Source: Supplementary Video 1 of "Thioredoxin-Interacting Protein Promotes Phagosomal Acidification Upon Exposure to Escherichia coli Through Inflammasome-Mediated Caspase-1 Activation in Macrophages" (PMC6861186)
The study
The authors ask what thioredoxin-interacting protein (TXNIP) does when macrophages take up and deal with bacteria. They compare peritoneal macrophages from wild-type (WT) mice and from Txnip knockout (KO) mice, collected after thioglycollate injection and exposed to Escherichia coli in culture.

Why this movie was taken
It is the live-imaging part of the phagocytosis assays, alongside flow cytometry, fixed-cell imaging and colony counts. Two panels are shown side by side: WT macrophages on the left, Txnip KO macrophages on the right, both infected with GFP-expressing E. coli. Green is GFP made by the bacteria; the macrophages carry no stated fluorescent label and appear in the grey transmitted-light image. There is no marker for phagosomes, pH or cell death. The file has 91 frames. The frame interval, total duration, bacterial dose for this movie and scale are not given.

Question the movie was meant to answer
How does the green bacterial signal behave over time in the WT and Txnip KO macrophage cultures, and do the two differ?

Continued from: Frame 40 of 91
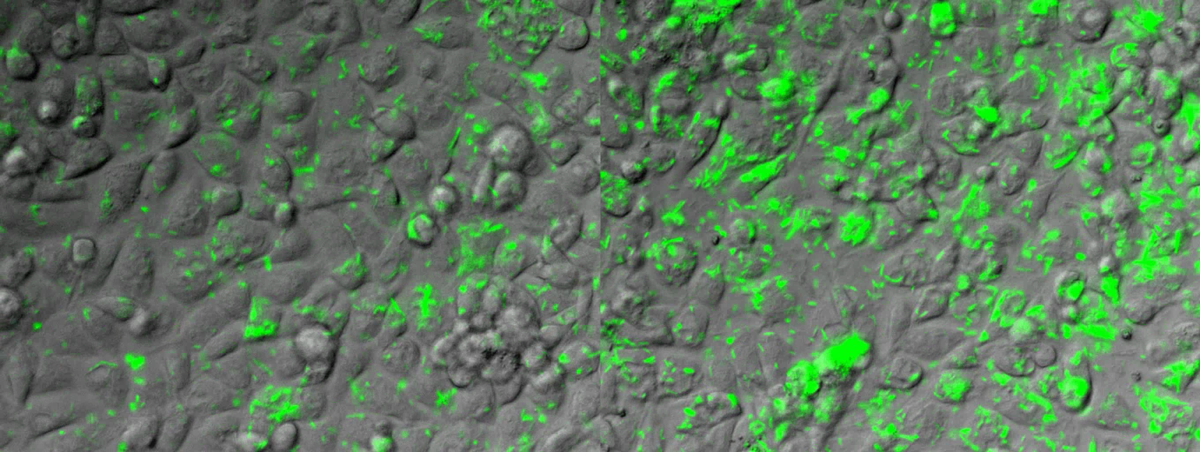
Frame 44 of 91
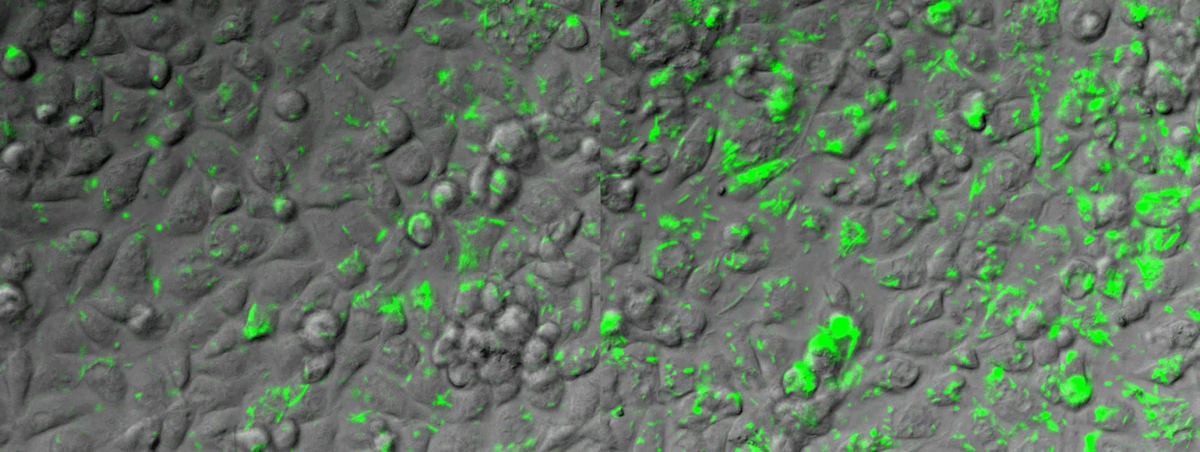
A rounded knockout macrophage now gives the clearest sign so far of cargo changing within one cell. Its compact GFP mass spreads into a ring over frames 41-43 and by frame 44 has a clear centre and about half its earlier brightness. Bacteria may be dispersing within the cell or around its surface, with some acid quenching or digestion, but shedding or a focus shift could also explain the loss.

In WT, the small rounded macrophage keeps its bright crescent, which now follows more of the cell's outline. That strengthens the case for firm retention, not for killing.

A knockout filament or chain spanning more than one cell appears at frame 42, too suddenly for growth, and stays beside an elongated macrophage, thinning by frame 44. The anchored aggregate bends around a granular cell, perhaps through pulling by that cell or passive folding, and remains saturated.

Free bacteria thin out across the knockout centre, and coverage falls by about a third in both cultures between frames 40 and 44. Knockout macrophages therefore share in a net loss of bacteria, while their load stays about three times that of WT.

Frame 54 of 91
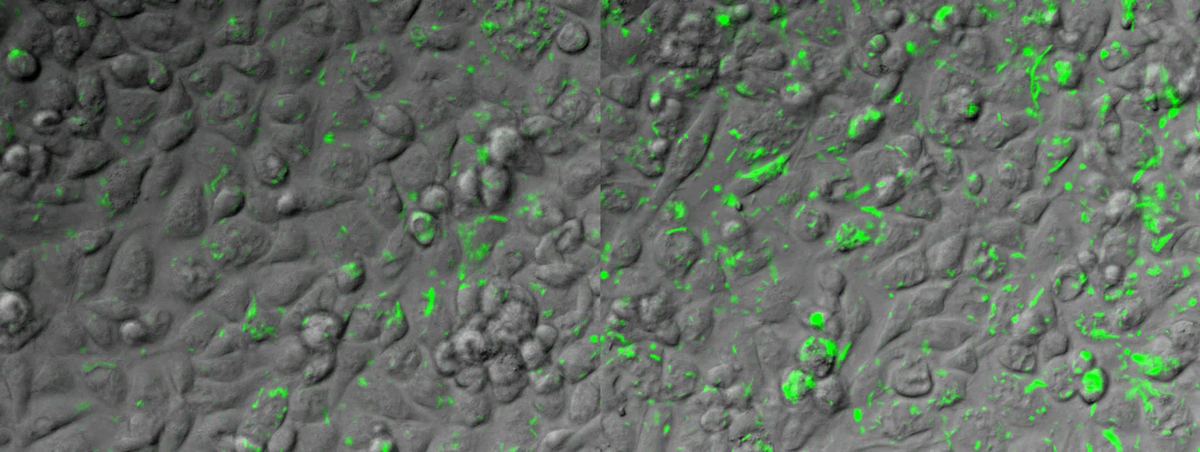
Both cultures clear about half of their remaining bacterial signal over frames 45-54, so knockout macrophages still accompany net loss at nearly the WT pace. Uptake and digestion could contribute; part of the final drop at frame 54 is sudden and shared, so bacteria leaving focus probably adds to it. The knockout still carries about three times more.

The knockout's anchored aggregate breaks up. From frame 45 it separates into a small cap and masses that match the outlines of two rounded macrophages, and by frame 54 dark texture shows through what had been saturated GFP. These cells are probably holding or engulfing portions while loose bacteria shed; partial quenching is possible but not separable from shedding. Another rounded knockout cell keeps compact, bright GFP from frame 49 onward, so retention there has not meant rapid signal loss.

The knockout filament stays attached at one end of its length and bends by frame 54, suggesting a flexible chain rather than engulfed cargo. In WT, the small rounded macrophage keeps its peripheral GFP, but after frame 49 this begins to fade, to roughly half by frame 54. Quenching or digestion of retained cargo now becomes plausible, though shedding would look similar.

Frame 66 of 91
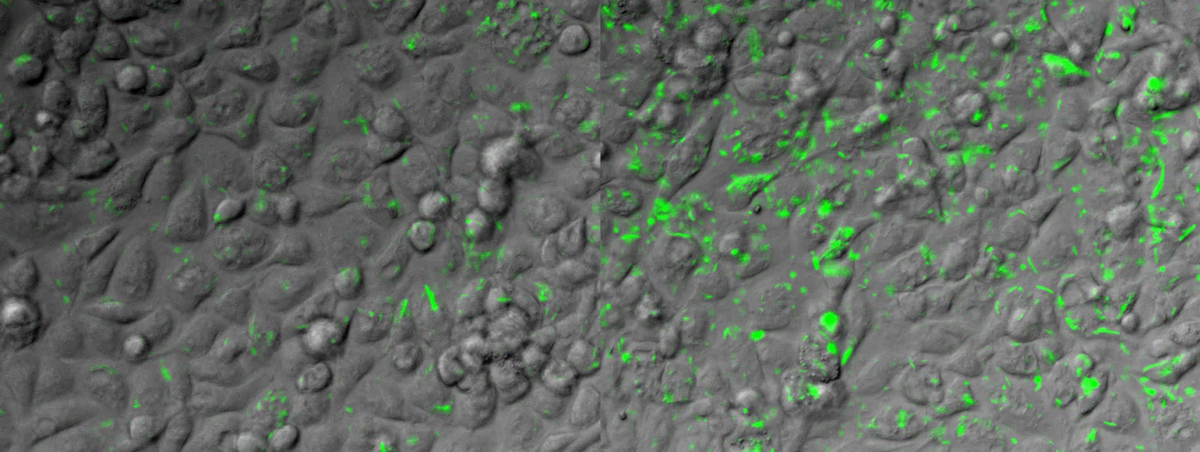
The two cultures now behave differently: WT keeps losing bacterial GFP, by about 40% over this interval, while the knockout holds. Knockout coverage rises from frame 55, swings between about 12 and 17% with a high at frame 64, and is back near its frame 54 level at frame 66. Uptake with digestion or acid quenching may exceed supply in WT, whereas growth and arrival probably match removal in the knockout. GFP alone does not separate these.

The WT small rounded macrophage, which long held a bright peripheral crescent, continues to fade while remaining in place, to about a fifth of its steady level by frame 66, although some of the last drop is shared by the whole field. A filament lying in a nearby gap stays as bright as before, so bleaching does not explain the fade. Quenching or degradation of retained bacteria fits; shedding could do the same.

Knockout macrophages can lose cargo signal too. The two rounded cells under the former aggregate become mostly dark and granular over frames 58–66, through digestion or shedding, while the compact cap above stays saturated. Rods also remain along an elongated knockout macrophage, condensing into a shorter patch by frame 66, consistent with firm adhesion or slow engulfment.

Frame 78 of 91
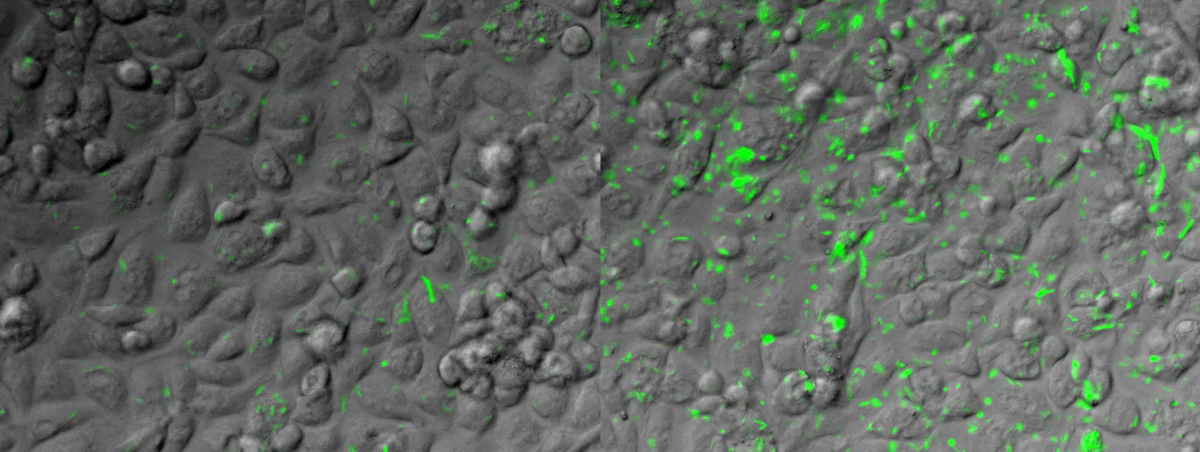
WT macrophages now sit among few visible bacteria, about 1% of the field by frame 78, while the knockout still carries about 10%, close to its starting coverage. WT gaps stay nearly empty and refill only briefly, which fits removal keeping ahead of supply. In the lower cell of a stacked rounded pair, the WT macrophage that long carried a GFP crescent loses nearly all of it while staying in place; the filament in a nearby gap stays bright. Acid quenching or digestion fits better than bleaching, but shedding would look the same. Another small rounded WT cell keeps its edge signal, so clearance is incomplete.

The knockout is high at frame 68, with out-of-focus haze, then falls. WT rises and falls in the same frames at its lower level, so focus or settling probably shapes this peak. The knockout's lasting signal is at contacts: patches on a flat macrophage and near the tip of an elongated one persist throughout without sustained dimming, suggesting firm adhesion or slow processing. More free bacteria appear as round spots by frames 76–78, perhaps damaged cells, but upright or defocused rods could explain this. The anchored cap stays bright but becomes smaller.

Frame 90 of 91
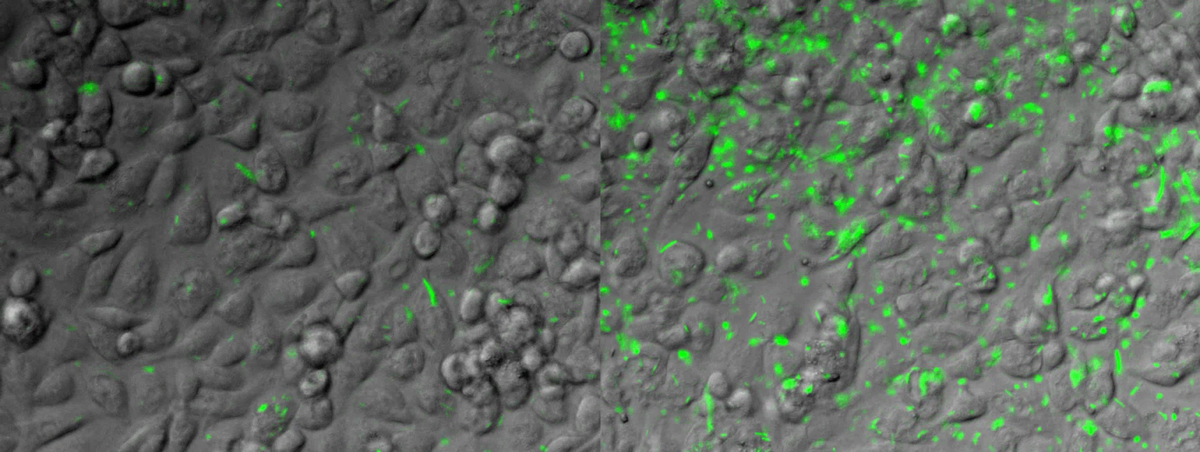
The divergence widens to the end of this interval: WT macrophages keep their surroundings almost free of GFP-bearing E. coli, under 1% of the field at frame 90, while knockout coverage edges up to about 14%. At frame 84 bacteria briefly cover the lower cell of a WT rounded pair and the gap below it, and are gone a frame later, so that contact was not capture. One filament and a granular cell's speckles remain, so WT clearance is incomplete. Removal probably exceeds supply in WT, and growth or arrival offsets it in the knockout. The near-equal loads around frames 6 to 14 argue against starting dose as the whole cause, but do not show that killing alone is weaker.

Knockout macrophages are not inert. One rounded cell gains a central GFP mass that becomes compact and stays bright through frame 90, fitting engulfment or tight binding without rapid quenching. A nearby cell's large mass at frame 80 breaks into granules and dims, through digestion, quenching or shedding. The anchored cap, long saturated, is finally reduced to small remnants over granular cells. Knockout macrophages can therefore lose bacterial signal locally, while free bacteria remain abundant, especially in the crowded upper region.

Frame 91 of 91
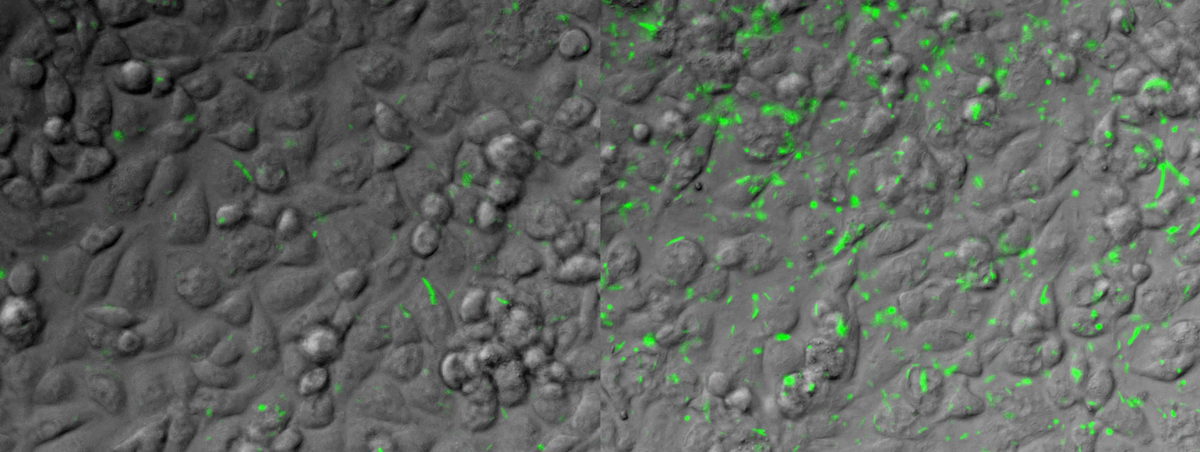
The movie ends with the difference intact: WT macrophages have few GFP-bearing E. coli around them, while the knockout still carries more than ten times the coverage. The last step removes nearly half of the knockout signal and about a quarter of WT's. So large and sudden a drop is exchange or defocus, too fast to read as killing; in the knockout, loose clumps between cells near the upper centre scatter or leave within that one frame.

Macrophage contacts outlast that turnover. The knockout patch along an elongated macrophage narrows until separate rods show, so loosely held bacteria probably left a firmly attached core. Rods now line part of a granular macrophage's border nearby, suggesting fresh surface binding, while a rounded cell keeps its central GFP mass. In WT, the filament remains and the granular cell's speckles are fewer.

Overall, bacterial signal rises from nearly matched levels around frames 6 to 14, then almost disappears in WT and persists in the knockout. Weaker uptake or killing without TXNIP would fit, but so would faster bacterial growth or supply in that culture; GFP alone cannot separate them.

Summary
Elicited macrophages and live, GFP-expressing E. coli compete in each culture. Bacteria divide, drift and settle among the cells, while macrophages bind some, probably engulf them, and may quench or digest their GFP. The knockout started with about half again as much GFP, but WT caught up, and both covered some 16–22% of their fields at frames 6–14. WT peaked near 25% at frame 18 and then fell almost continuously. The knockout kept rising to nearly half its field at frame 26; the aggregate that arrived at frame 15 was only a small part of this. Both then declined to frame 54, the knockout somewhat more slowly. After that the knockout levelled off, mostly at 10–15%, while WT dropped about fivefold further, to under 1%. Single-frame jumps were largely shared by both cultures, so focus or settling probably shaped them. Knockout macrophages still held bacteria, and some lost cargo signal, so any defect appears partial. Most macrophages remained in place, without widespread visible lysis.

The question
The movie answers this largely for signal, not for cause. The cultures are nearly matched at frames 6–14, part from about frame 20, and differ about threefold by frame 30 and more than tenfold by frame 90. WT ends at under a tenth of its starting coverage; the knockout is near its own start at frames 84–90 and below it at frame 91. The early match argues against starting load as the whole explanation. Slower uptake, weaker killing and faster bacterial growth or supply all remain possible, and fading GFP cannot separate killing from acid quenching, detachment or defocus. Less nitric oxide is not an obvious reason: Txnip-deficient peritoneal macrophages made more of it after E. coli (PMC3789754). One field per genotype also says nothing about reproducibility. Reduced clearance without TXNIP is consistent, not proven.

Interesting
First, the knockout's aggregate stayed anchored from frame 15, split from frame 45 and was remnants by frame 90, leaving granular macrophages beneath. Several cells may dismantle a target too large for one. Attachment is fairly certain, engulfment is not. Confocal stacks with membrane dye and outside-only bacterial staining would test it.

Second, a small WT macrophage kept a steady GFP crescent over frames 30–49, then faded to under a tenth of it by frame 78 without moving, while a nearby filament stayed bright. A knockout cell's compact mass became a dimmer ring over frames 41–44. Delayed quenching or digestion of retained cargo fits, with moderate confidence in WT and low in the knockout, since shedding could look alike. LysoTracker with an acid-stable second bacterial fluorophore would separate quenching from loss.

Third, filaments or chains appeared in both cultures, and one remained in a WT gap at the end. Elongated bacteria may escape engulfment, as longer E. coli do with human macrophages (PMC11410268), or stress may block their division. Their persistence is moderately certain, the cause a guess. Septum staining, and feeding sorted short and long bacteria to WT and knockout macrophages, would test this.

